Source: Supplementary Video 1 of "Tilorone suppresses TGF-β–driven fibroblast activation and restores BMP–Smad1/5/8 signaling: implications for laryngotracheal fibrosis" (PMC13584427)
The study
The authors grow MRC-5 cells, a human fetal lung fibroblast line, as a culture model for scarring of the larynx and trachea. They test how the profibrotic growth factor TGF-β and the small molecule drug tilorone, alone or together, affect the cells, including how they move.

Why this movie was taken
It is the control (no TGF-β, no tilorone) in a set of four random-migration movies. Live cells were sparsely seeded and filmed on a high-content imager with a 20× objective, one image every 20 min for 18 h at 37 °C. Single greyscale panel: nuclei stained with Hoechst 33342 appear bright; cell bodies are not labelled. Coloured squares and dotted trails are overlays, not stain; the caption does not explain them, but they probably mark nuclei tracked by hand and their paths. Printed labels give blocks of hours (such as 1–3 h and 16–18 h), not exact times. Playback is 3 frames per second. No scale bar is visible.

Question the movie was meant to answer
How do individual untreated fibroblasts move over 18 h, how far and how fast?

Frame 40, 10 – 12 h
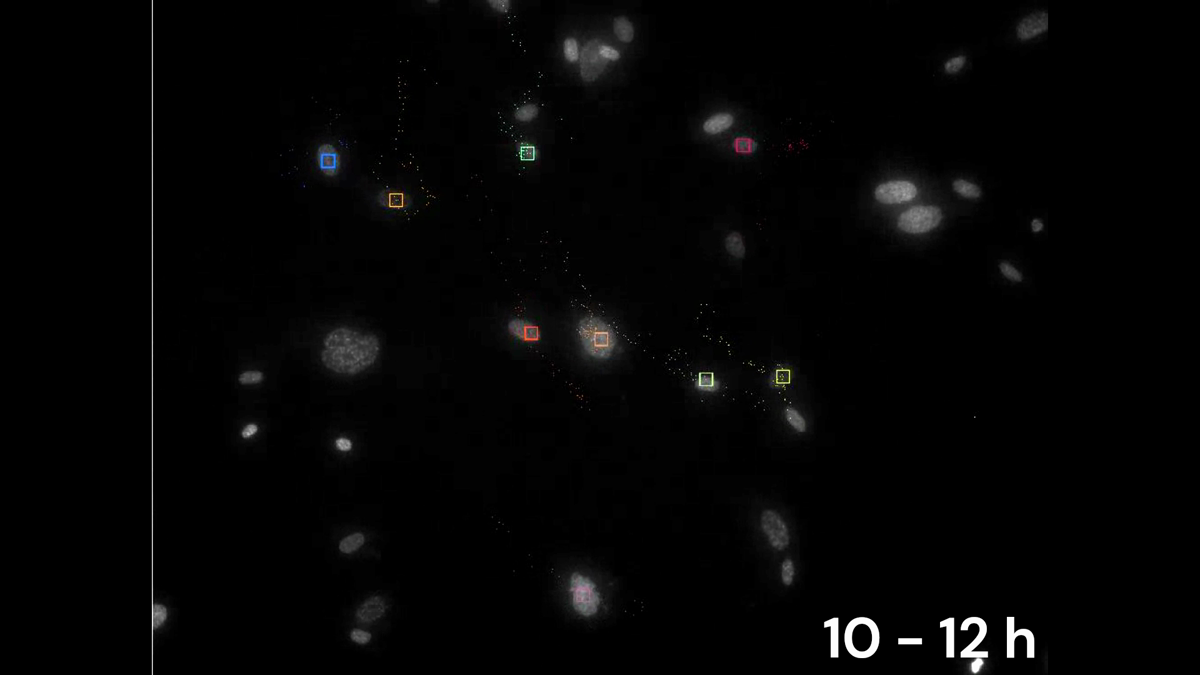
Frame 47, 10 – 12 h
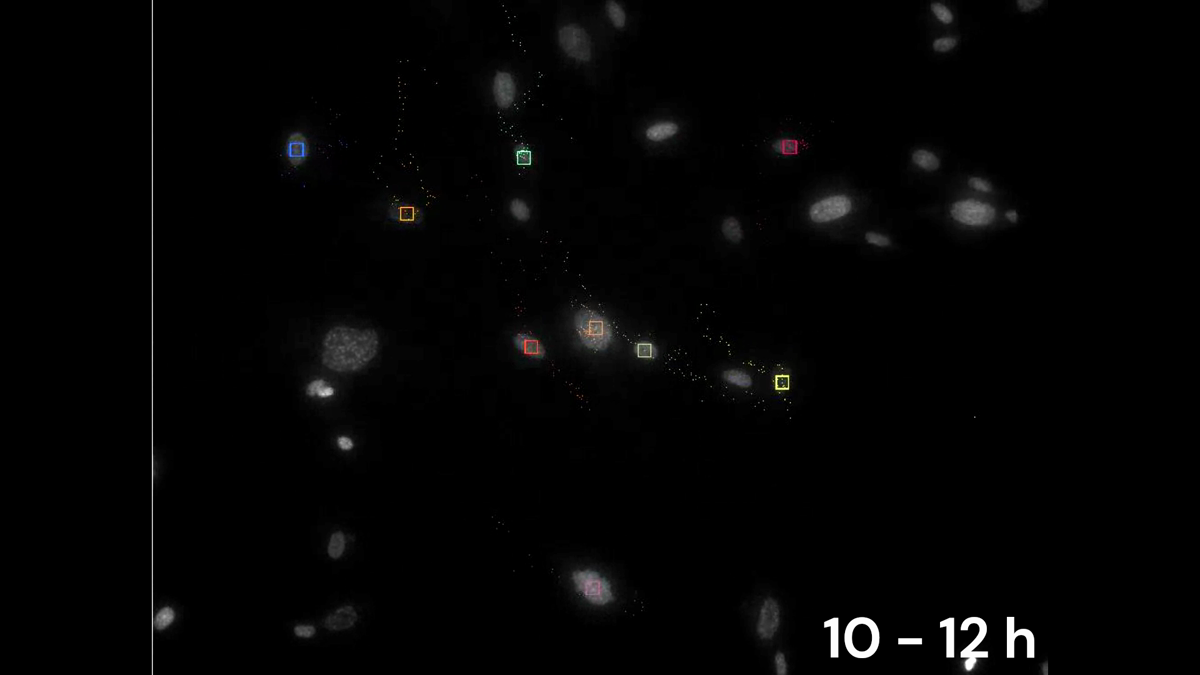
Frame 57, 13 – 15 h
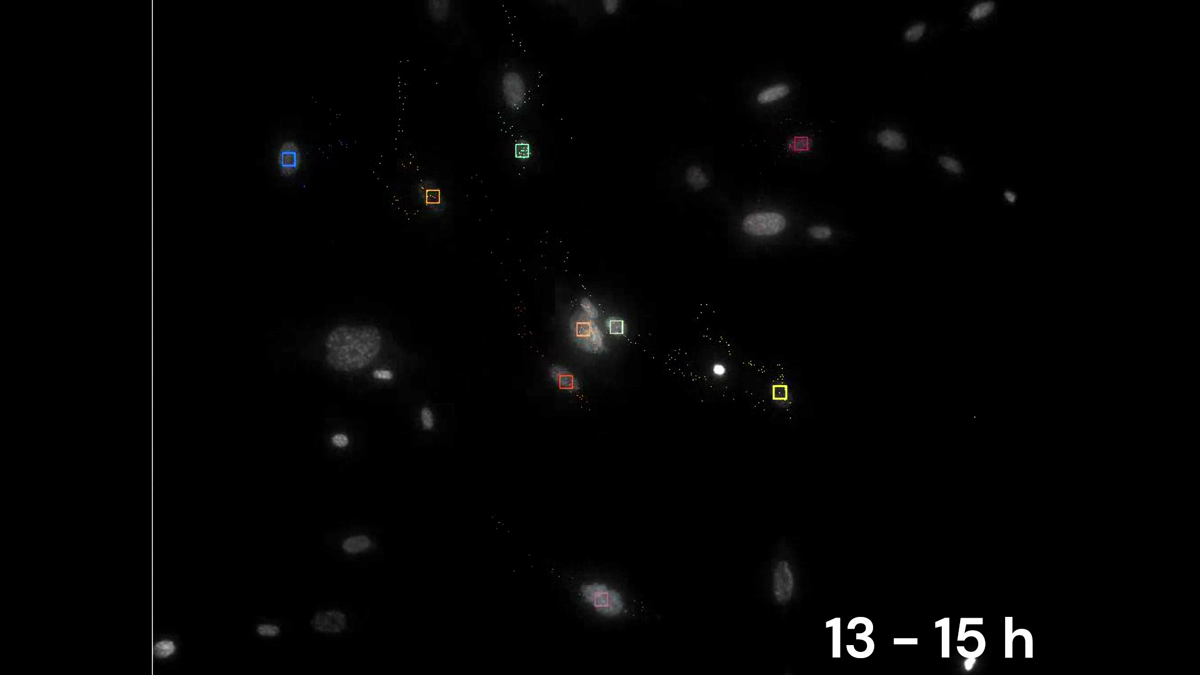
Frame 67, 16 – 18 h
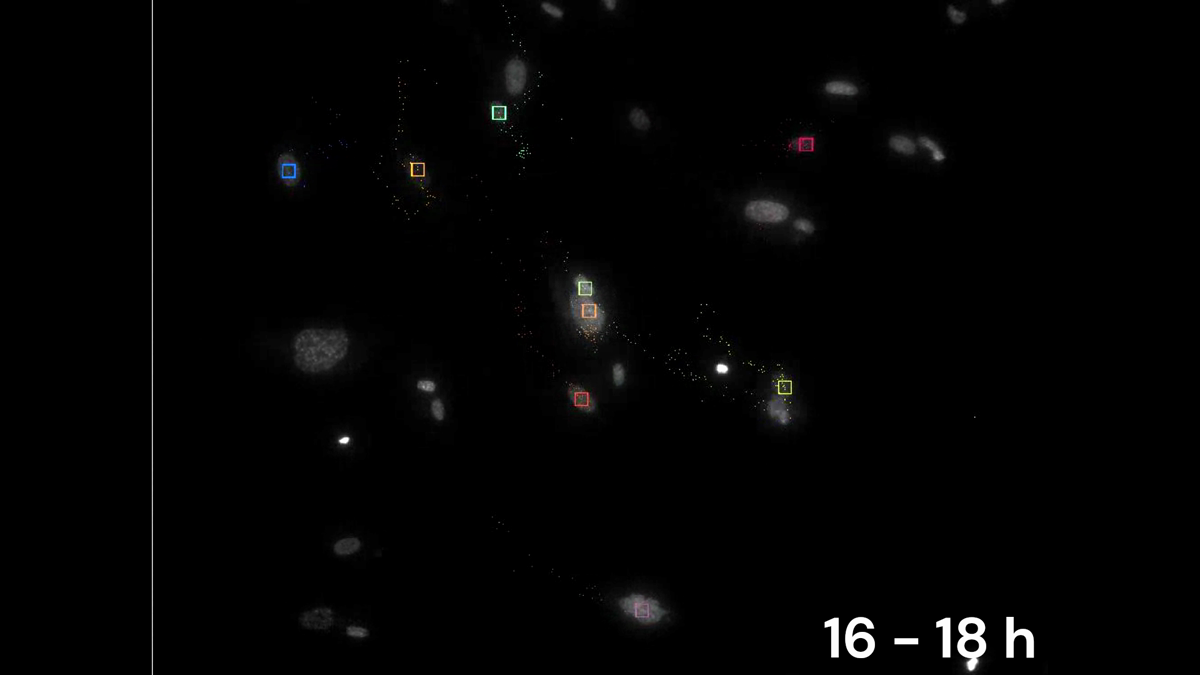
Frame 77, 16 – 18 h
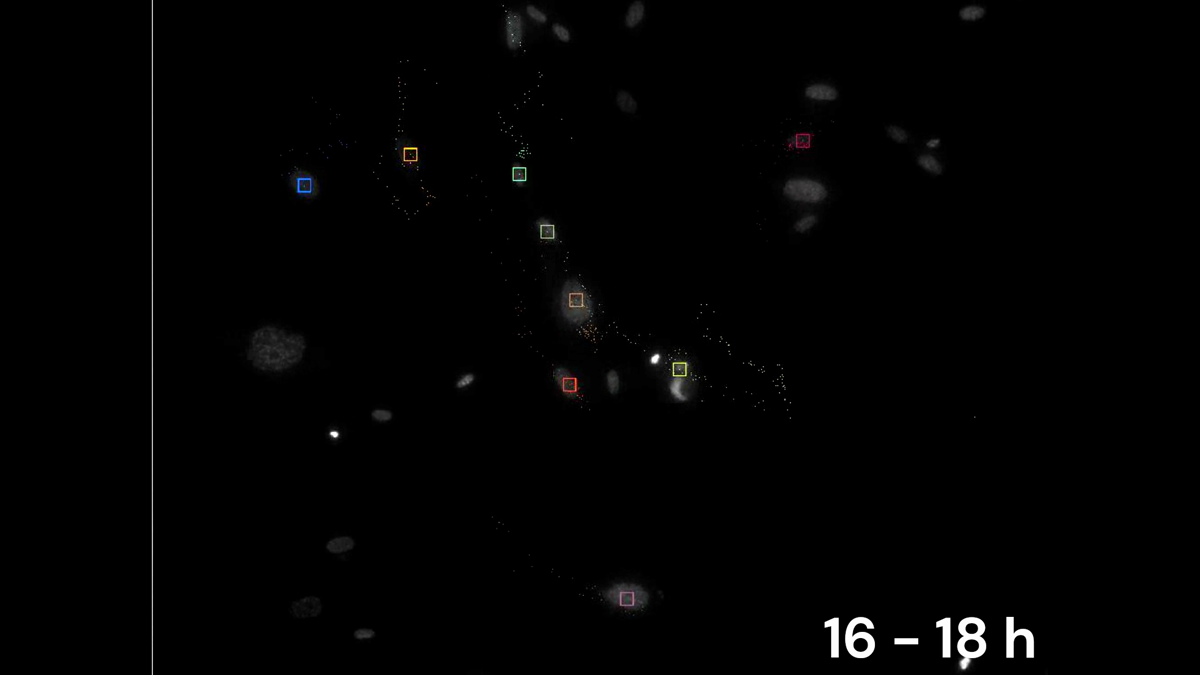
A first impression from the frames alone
Two living neighbours close in on a dying cell. Seen: the large elongated nucleus below first drifts away from the condensed body (about frames 53-55). It then turns and covers about four nuclear lengths toward the site of the body and the tracked cell. The tracked cell also closes on the body, and by frame 77 all three nuclei are bunched, with the gap from tracked nucleus to body roughly halved. Both approaches begin only after the condensation near frame 51. Established: dying cells can release attractants such as nucleotides and lysophospholipids, and fibroblasts can act as non-professional phagocytes. Inference: this could be recruitment to, or clearance of, a corpse in a culture meant to show undirected migration. The irregular cell may instead be heading for the tracked cell, and n is one.

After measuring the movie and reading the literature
Fibroblasts bunch up with a dying neighbour
In one untreated lung fibroblast movie, two cells end up beside a neighbour that shrank and probably died, and all three then shift together; whether they were drawn to it or met it by chance cannot be told from stained nuclei alone.

The tests that would decide this could not be run: no death marker, membrane label or uptake assay exists in these movies, and corpse movement with and without contact was not compared. What follows is what the nuclei show.

One fibroblast nucleus right of centre collapses to about a third of its area between frames 49 and 50 and is still compact over 6 h later. Death is the likely reading. Two neighbours end beside it: the large nucleus from below goes from 269 to 38 px away, the dim tracked cell from 76 to 27 px, after jitter removal.

The order of events complicates the idea of attraction. The large nucleus was leaving before the condensation. The tracked cell first moved away from the body, towards the large nucleus, which was heading straight for it (0 degrees, against 16 degrees for the body). The tracked cell had also been within 27 px before the death. Between frames 74 and 77 both cells and the body shift left together by about 60-80 px while the background barely moves. A physical link is inferred.

A similar sequence occurs in the TGF-beta movie: a nucleus condenses, a neighbour's nucleus overlaps it, and between frames 73 and 76 the body moves about 70 px along the departing cell's path. That makes 2 of 6 scoreable bodies across four movies. Two other bodies moved without a scored contact, so joint movement is not proof of carrying.

Chance is a fair but incomplete account. Among matched pairs in the control movie, 22 of 216 halved their distance, but only 28 of 1318 made an approach like that of the large nucleus. Around fresh bodies 12 of 18 neighbours ended nearer, many slightly; around an older body 2 of 8. The comparison with living pseudo-bodies, which drift outward on average, leans toward attraction but is unfair because those bodies move.

The large nucleus is not plainly healthy: it compacts, reopens lobed and ends crescent-shaped against the tracked cell. Contraction or failed division may explain some late steps.

The passages read do not report this, and dying cells were excluded from tracking. Fig. 4 itself could not be opened. Fibroblasts moving toward and engulfing dying-cell material is published; a 2025 review treats lung fibroblast clearance as little tested. I put chance contact with sticking or uptake at about 50%, recruitment at 15%.

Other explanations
1. Find-me recruitment by the dying cell (about 15%). For: L turns 1.3 h after the condensation, heading within 16-25 degrees of B; 12 of 18 neighbours of fresh bodies end nearer; L's long approach is matched by only 2% of control windows. Against: Y first moves away, L's heading fits Y better, and the older body has 2 of 8 nearer. Needs many deaths against stationary control points; not run.

2. Contraction or abnormal division of L as the main cause of the late fast steps (about 15%). For: L compacts, reopens lobed and jumps about 53 px in one step (66 to 67). Against: it had already travelled about 130 px (56 to 61) with a normal elongated nucleus.

3. Cell-in-cell entry of Y into L (about 5%). For: crescent nucleus at frames 76-78. Against: two independent time points at most, no membrane label; crowding also deforms nuclei.

4. Artefact (about 5%). Stage jitter up to about 12 px per step after the opening frames is real but was removed, and cannot give 60-80 px local shifts. Display scaling alters brightness, not position. Y is dim and read partly from its marker.

The rest (about 10%) is none of these, for example floating debris or prolonged mitotic arrest of B.

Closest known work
Nearest opened: PMC7461560 (in part). Time-lapse of human dermal fibroblasts that moved toward and engulfed secreted melanosome clusters, and internalisation of phosphatidylserine-exposed apoptotic melanocytes. Same: fibroblasts meeting dying-cell material. Different: dermal cells, added clusters or melanocyte corpses, uptake shown with labels. What is left as new here is only a nuclear-level view of a fibroblast corpse moving with lung fibroblasts of the same line, 2 of 6 bodies, uptake untested.

PMC12615048 (opened in part): 2025 review naming fibroblasts as emerging non-professional phagocytes; its fibroblast passage begins "No studies have directly assessed efferocytosis by lung" (cut off in the output).

Abstracts only: PMC5712531, clearance by fibroblasts known for half a century; PMC3312890, astrocytes collect and engulf dead cells in vitro; PMC10907354, crescent-shaped outer nucleus as a sign of entosis.

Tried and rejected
- Step correlation after condensation: x correlations among B, Y and L are 0.74-0.80, but 0.24-0.33 without the last two steps, so tethering before the end is not shown.
- Windows with two or more neighbours closing 30 px: 44-91% of pseudo-body windows, too common to be a test; replaced by start-distance-matched pairs.
- First distance script failed on a frame-index error; rerun in a check.
- Automatic body list: dropped a short edge entry in Video 1, a re-detection of B, a mark at the panel edge in Video 4 that never moves, a segment swap in Video 3, and a cluster of bright dots at the top of Video 3 that moves in with large dim nuclei. The dots may be corpses or debris and were not scored.
- Mitosis of B: unlikely, since it stays compact over 6 h; prolonged arrest is not excluded.
- My first version said most neighbours in Video 3 did not come nearer. Recount of a check: 6 of 10 did, five by 7-17 px and one by 80 px. Corrected here.

